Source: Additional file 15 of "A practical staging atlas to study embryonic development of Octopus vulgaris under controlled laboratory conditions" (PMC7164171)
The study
The authors incubate common octopus egg strings without the mother, in a recirculating artificial seawater system at 19 °C. They describe embryonic stages using bright-field and light sheet microscopy and look for signs that can be used to check embryo health.

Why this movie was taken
It is part of the description of live embryos and of the readouts for monitoring their health during organogenesis. It shows one untreated embryo at Stage XVII; the frames appear to be transmitted bright-field, with the embryo inside its transparent chorion. No stain or fluorescent marker is mentioned; colours are natural. In the paper, embryos of this period have a mantle, pigmented eyes, arms, an outer yolk sack and coloured skin spots (chromatophores); the mantle and the arms lie at opposite ends of the body axis. The view is not stated. Single panel; printed scale bar 476.3 µm. Frame interval and playback speed are not stated, and no clock is printed.

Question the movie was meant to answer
Is there visible internal movement in the living embryo at this stage, and if so, where and with what rhythm?

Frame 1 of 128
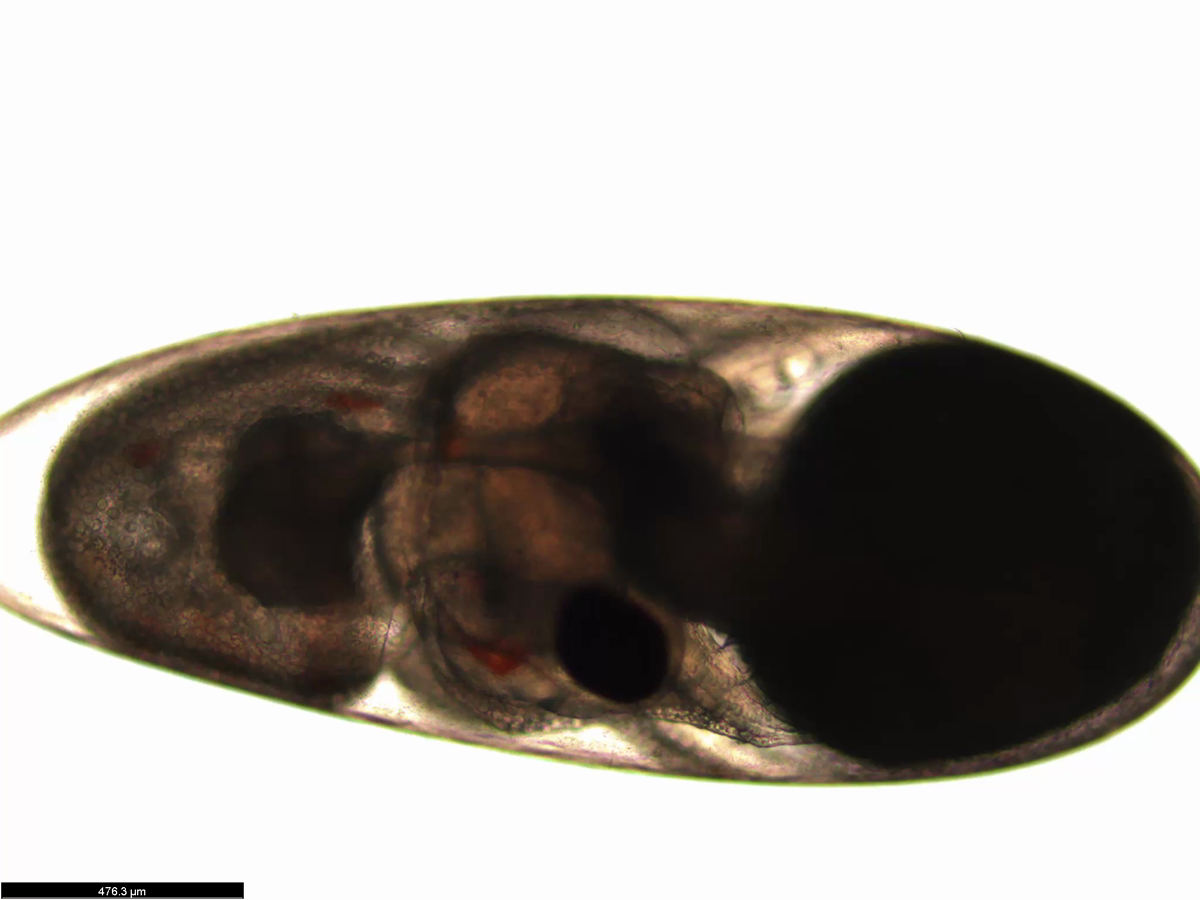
The embryo is building its organs on a finite yolk supply, sealed in a chorion without its mother. The mantle, which houses the viscera, lies at one end; the head with a heavily pigmented eye sits in the middle, and the arm crown meets the outer yolk sac at the other. The sac, roughly 0.8 mm across, looks nearly black because dense yolk blocks transmitted light. The dark mass inside the mantle is probably the inner yolk sac, and the narrower dark region through the head is probably the yolk neck joining the two. The paler head tissue is probably brain and optic lobes. Reddish spots on mantle and head are young chromatophores, whose pigment sacs are opened by radial muscles once these and their nerves work.

In other cephalopod embryos, contractions of the yolk-sac envelope move blood early on, while the systemic heart and two branchial hearts take over as they mature; mantle contractions later ventilate the gills. The movie tests which pumps are active here, and with what rhythm. The embryo now appears intact, with a rounded sac, smooth mantle and much external yolk remaining. I cannot identify a heart with confidence, and one frame cannot show beating.

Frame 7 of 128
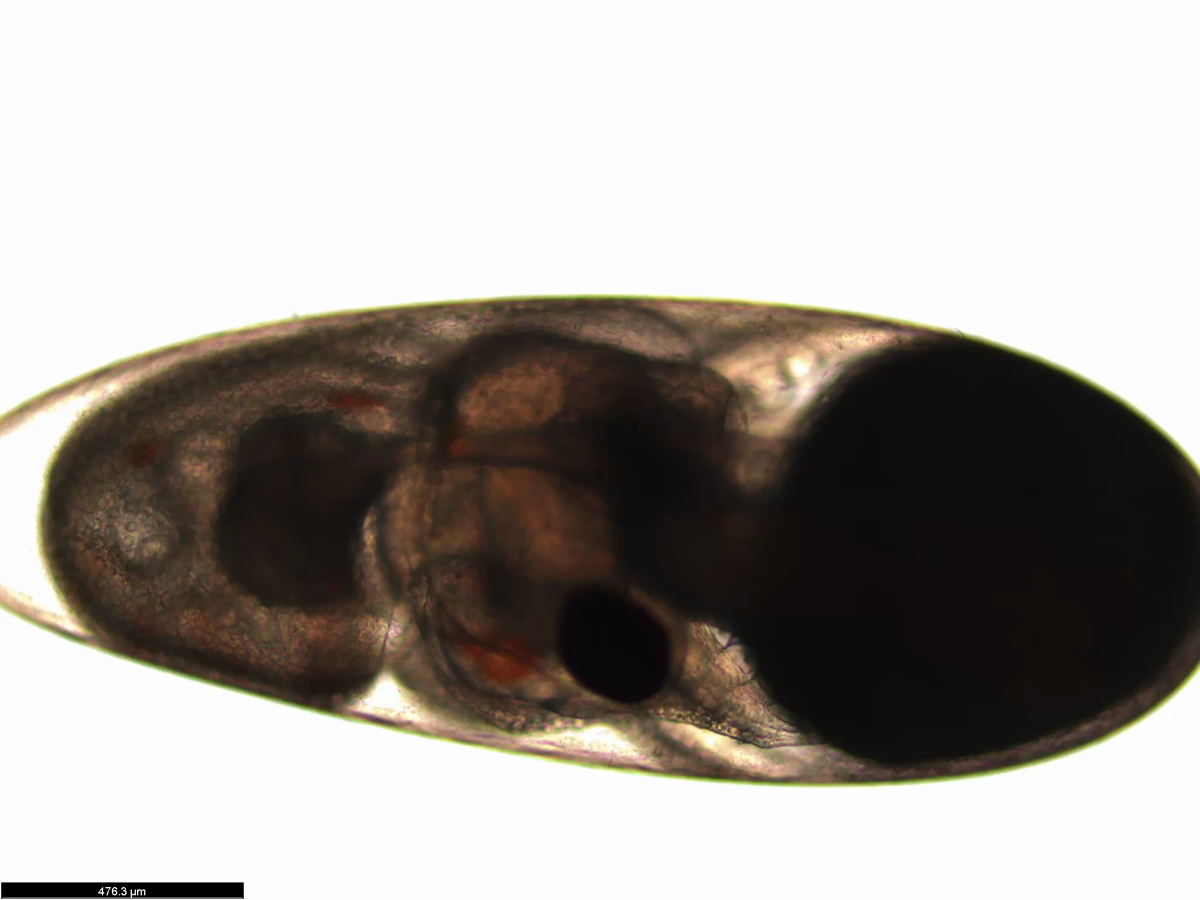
The embryo is alive and moving in at least two places. The outer yolk sac changes shape: its shoulder next to the arm crown flattens and loses its sharp edge, while the far end bulges into the gap beneath the chorion. The eye and the chorion barely move, so this is not drift of the whole embryo. Most likely, contractile cells in the sac envelope are squeezing around yolk that cannot be compressed, displacing it and stirring the blood spaces over it; in another octopus, waves of contraction cross the yolk-sac membrane during organogenesis (PMC12649247).

In the posterior mantle, beyond the presumed inner yolk sac, a pale rounded region is bright at frame 2, faint by 4–5 and bright again at 7. The skin cells over it stay in place and in focus, so tissue beneath them is changing, probably a heart or large vessel filling with clear blood and emptying. One full cycle thus takes about five frames, though one repeat is not yet a rhythm. The chromatophore beside the eye spreads from roughly 3,900 to 7,000 µm² as its pigment becomes less dense, probably because its radial muscles pulled the sac open, although a slight head tilt could contribute.

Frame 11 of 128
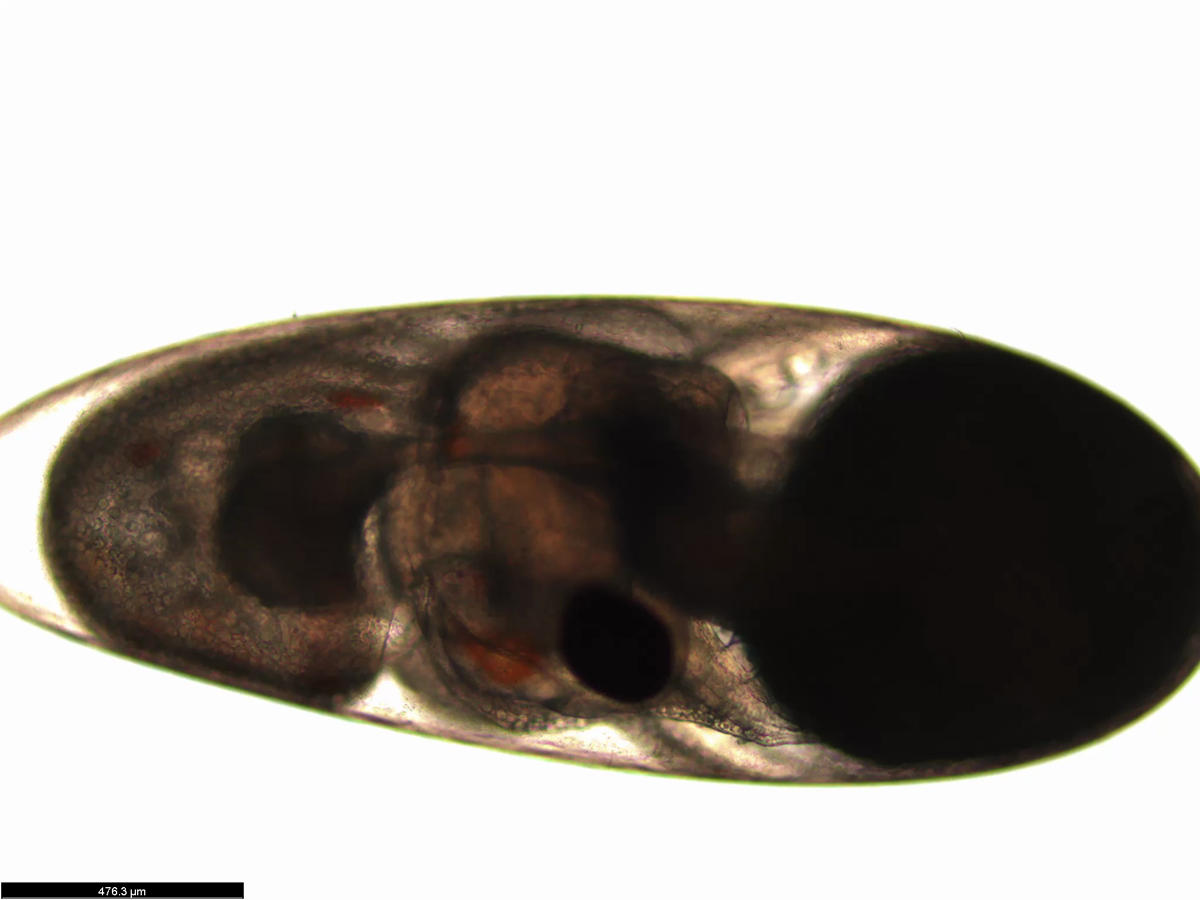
Two movements on different timescales now separate: a slow shift of the outer yolk sac and a faster pulse deep in the mantle. The yolk keeps moving in one direction, withdrawing slightly from the chorion on one flank while filling most of the gap on the opposite flank, toward the far end. The eye and chorion stay almost still, so the sac is deforming or tilting locally. This fits a slow contraction wave in its envelope pushing yolk aside, although the contracting cells are not visible, and the sac has not yet returned to its earlier shape.

In the posterior mantle, the pale rounded region loses its bright centre after frame 7, is faintest at 9–10 and begins to regain its pale outline at 11. It faded in the same way around frames 4–5, so this second emptying, about five frames after the first, strengthens the reading of a heart or large vessel. Two cycles are still few, and a focus change remains possible. The mantle outline barely changes, so I see no ventilatory stroke. The chromatophores hold their size.

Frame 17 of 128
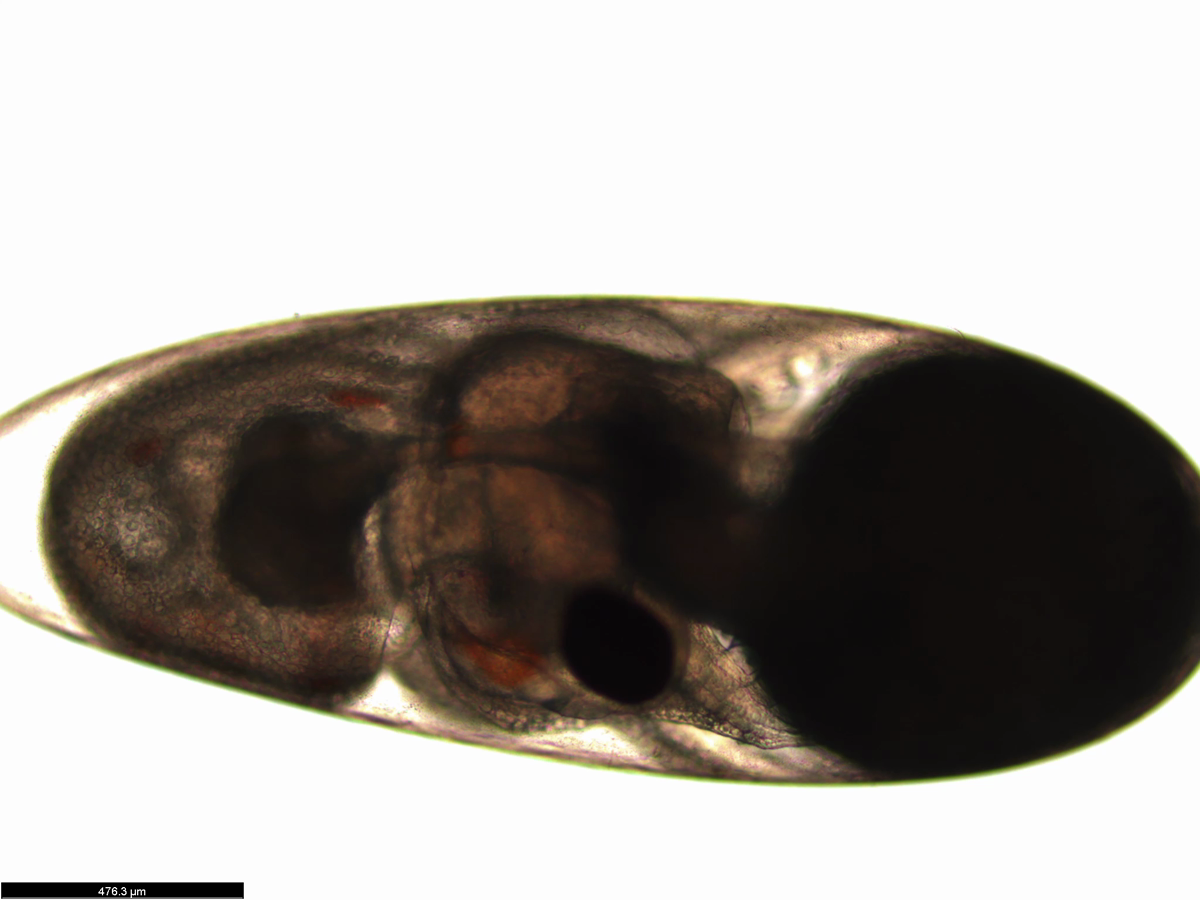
The outer yolk sac is still slowly shifting its contents the same way, with no sign of recoil. On the flank away from the eye, its shoulder draws back from the arm crown and the cleft between them widens. On the eye side, yolk bulges further until it almost fills the space beneath the chorion. The sac margin moves by up to about 50 µm, whereas the eye has crept only about 9 µm toward the sac since the start, so the head is probably being tugged gently by the yolk. This still suits a slow envelope contraction squeezing yolk across the sac, though passive tilting of the heavy sac about its neck is not excluded.

The posterior mantle changes faster: the pale rounded region fills at frame 12, fades around 14–15, then returns with a bright centre and clear rim by frames 16–17. Fillings at 2, 7, 12 and 17 are evenly spaced, about five frames apart, in the same place and beside a nearly still mantle wall. That regularity makes a beating heart or large vessel the best reading. Without a frame interval no rate can be given. The chromatophores remain unchanged.

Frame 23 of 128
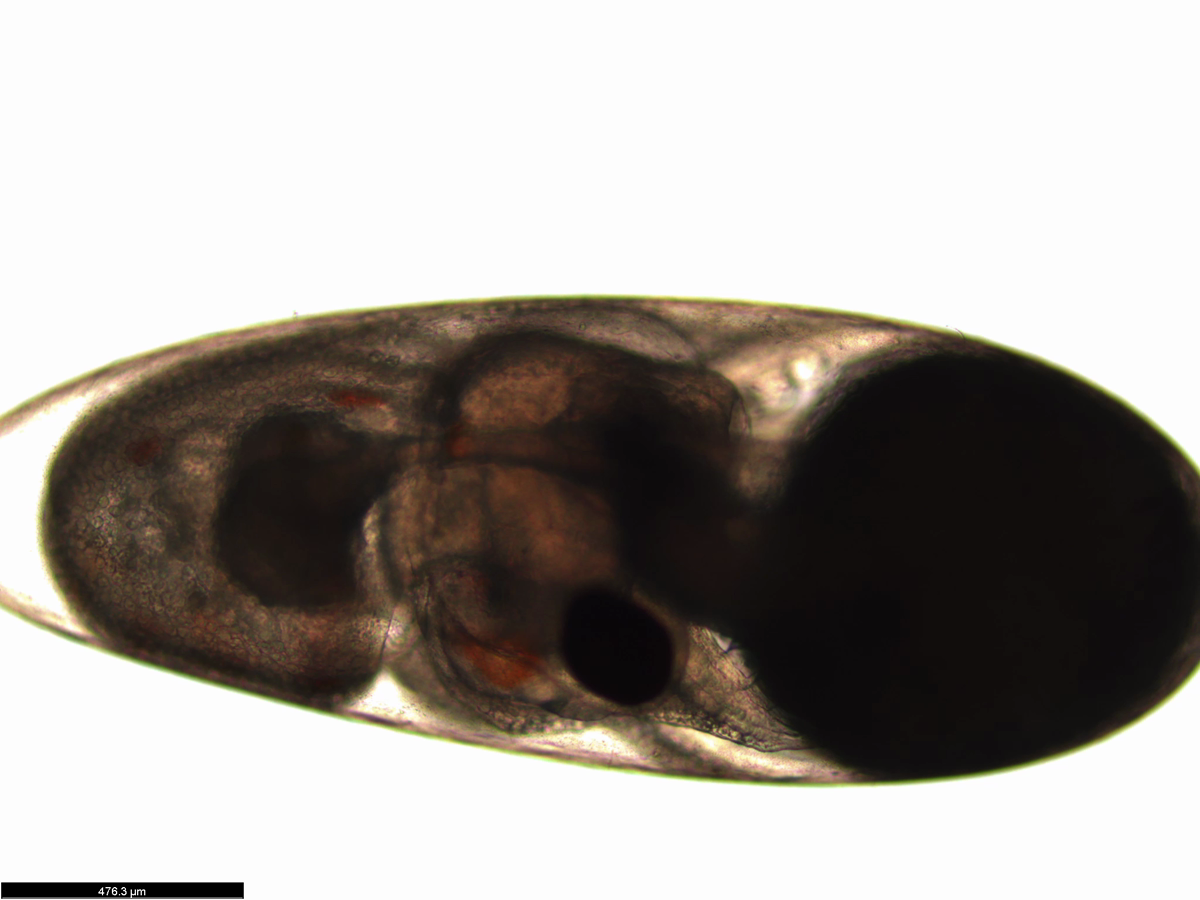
The presumed heart or large vessel keeps its beat. The pale region fades after frame 17, is weak around frames 19–20, regains a bright centre and rim by 21–22, and is dimming and losing its outline again at 23, a filling four to five frames after the last. As it fades, the tissue on either side of it brightens, and a small dark spot shows between it and the inner yolk sac; all this reverses when the chamber fills. An octopus has one systemic heart between two branchial hearts, so alternating chambers are possible, but neighbouring tissue pushed aside at each filling would look alike. Which heart this is cannot be told, and sparse frame sampling could misrepresent the beat.

The outer yolk sac moves much less than before. Its shoulder edges slightly back toward the arm crown, narrowing the cleft, while yolk encroaches a little farther beside the arm near the eye. This may be the start of relaxation in the envelope, but it is too small to call a recoil. The slow yolk shift therefore does not follow each presumed heartbeat, suggesting a separate driver. The chromatophores stay steady.

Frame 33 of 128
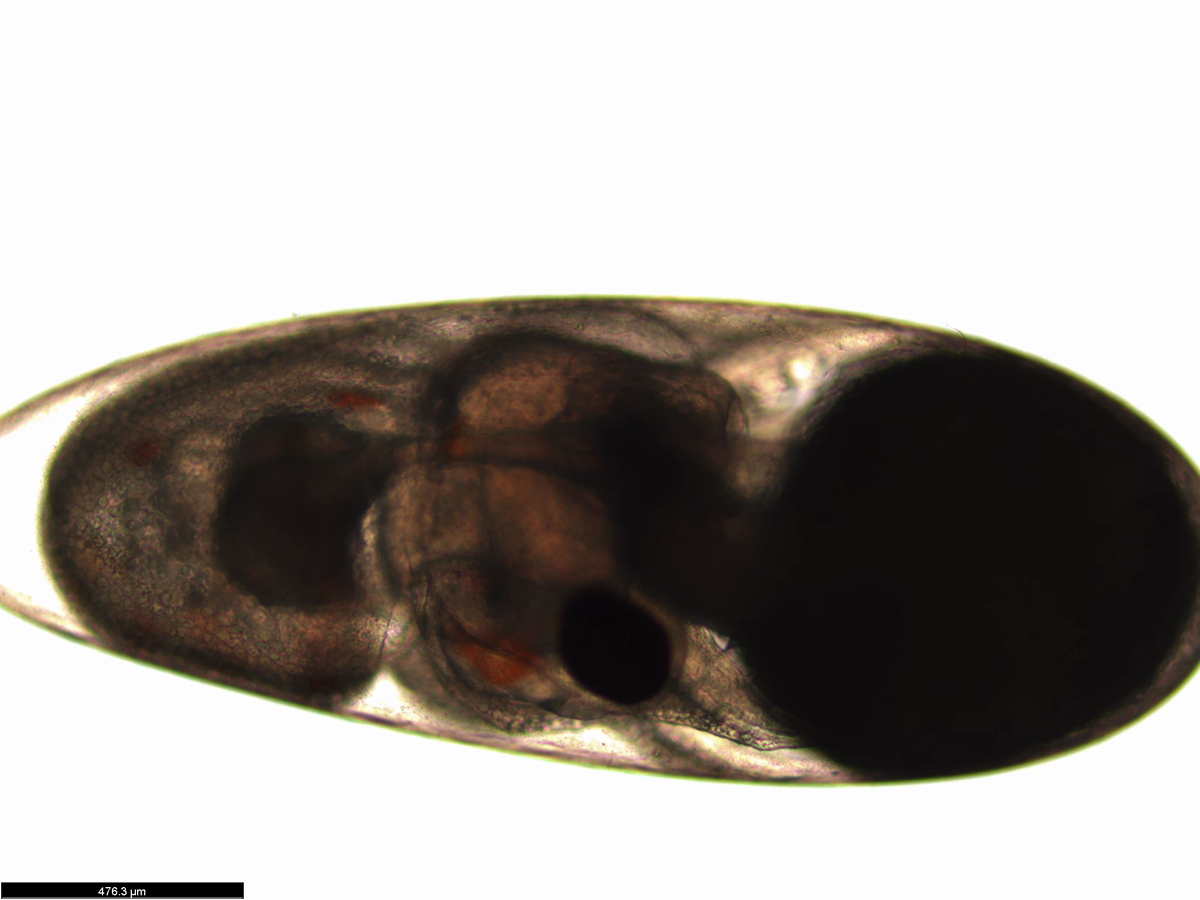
The presumed heart or large vessel keeps its rhythm. The pale region deep in the posterior mantle is weak at frames 24–25, bright at 26, weaker at 28, rounded and rimmed again by 30–31, and faded at 33. With the earlier peaks near 2, 7, 12, 17 and 21, this makes seven fillings about five frames apart, which argues against chance focus drift. The surrounding mantle wall barely moves, so the chamber appears to be pumping without any visible ventilatory stroke.

The outer yolk sac has now clearly changed direction. Its far end pulls away from the chorion, opening a thin gap, while its arm-facing shoulders move toward the head and cover more of the arm base near the eye. The envelope has probably begun to contract at the far end, or to relax near the arms, sending yolk back toward the head; passive settling remains possible. This reversal spans about two presumed heartbeats, supporting a slower, separate motor.

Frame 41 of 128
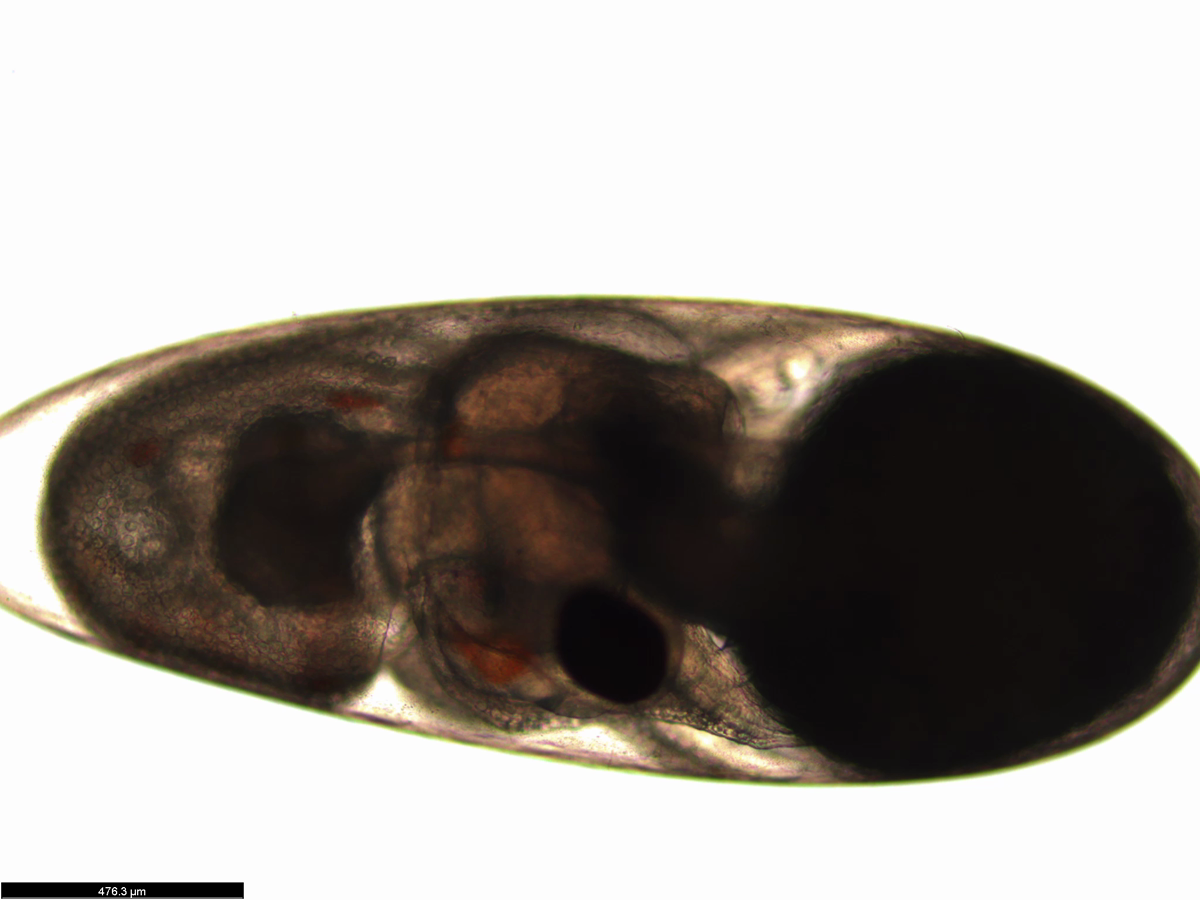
The presumed heart or large vessel completes two more cycles, the second a little slower, while the outer yolk sac almost stops moving. Deep in the posterior mantle, the pale chamber is faint at frames 33–34, bright with a clear rim at 36, faded at 38–39, and bright again by 41. Nine fillings have now passed at a spacing of about five frames, with the last nearer six. That regularity suits a myogenic or paced pump better than wandering focus, although skipped frames could hide faster beats, and which heart this might be is still unknown.

The sac keeps its headward position, with only a slight withdrawal from the chorion on the eye-side flank, so its envelope may be resting or holding tension. The head meanwhile eases about 5 µm back toward the mantle, as if released from an earlier pull. Beating without matching yolk movement further supports separate drivers. The mantle wall makes no visible ventilatory stroke, and the chromatophore beside the eye stays expanded.

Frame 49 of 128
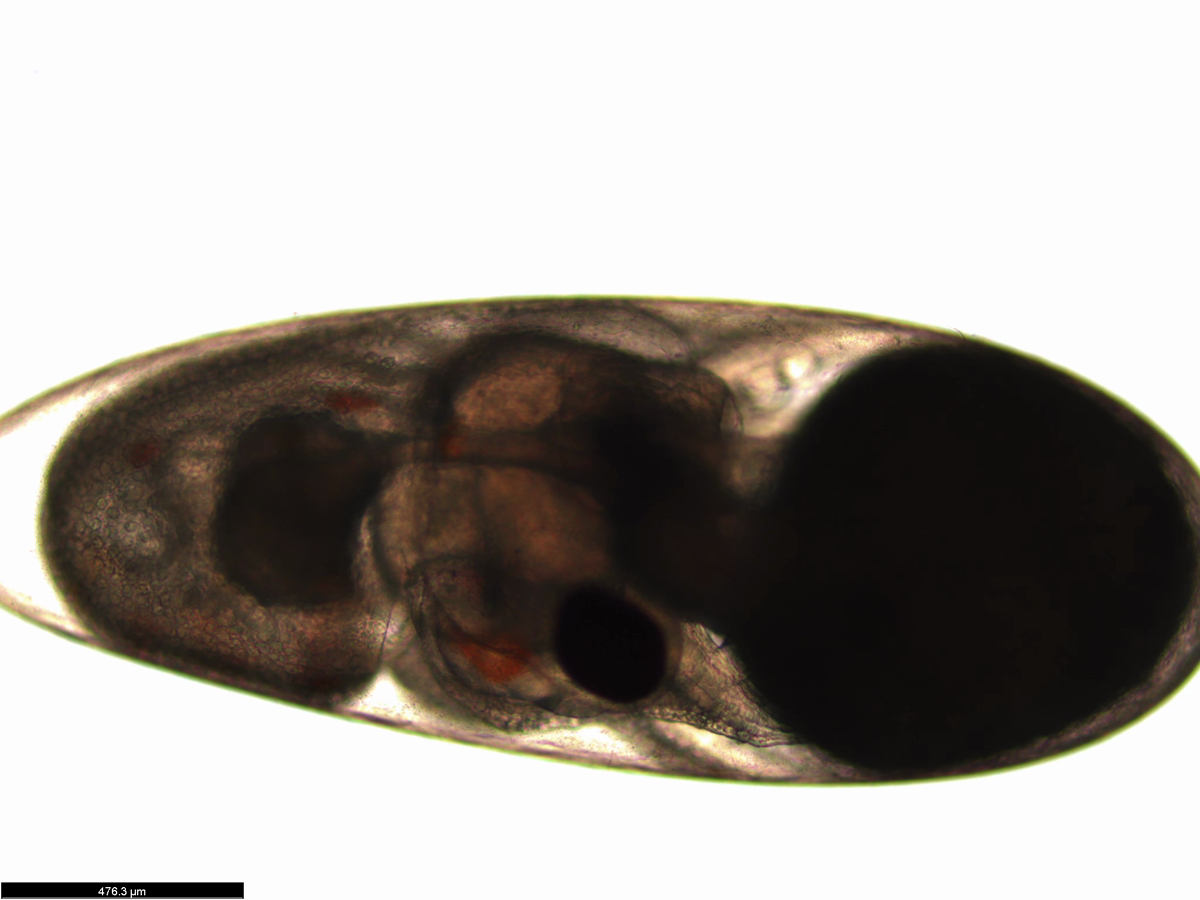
The outer yolk sac is moving again, this time across its width, with yolk passing from the eye-side flank to the opposite one. The eye-side margin lifts off the chorion, while the opposite shoulder by the arm crown grows rounder and sharper-edged and fills out toward the chorion. This reverses the sideways part of the early shift, and the sac is regaining the sharp shoulder it lost near the start. The envelope probably contracts in a slow, travelling pattern that lasts many presumed heartbeats. Rocking of the sac about its neck would look similar, and one excursion does not establish a rhythm.

The presumed heart is beating more slowly. Its pale chamber is compact and rimmed at frame 42, has lost its outline by 44, stays faint through 46, and is bright again only at 48. This interval of more than six frames compares with 4.4 to 5.2 frames up to frame 36, and the extra time is spent faint, so the chamber lingers in its emptied state. Because the slowing comes as the yolk starts to move again, the two rhythms may be linked, though one coincidence is weak evidence. The mantle wall still makes no visible stroke.

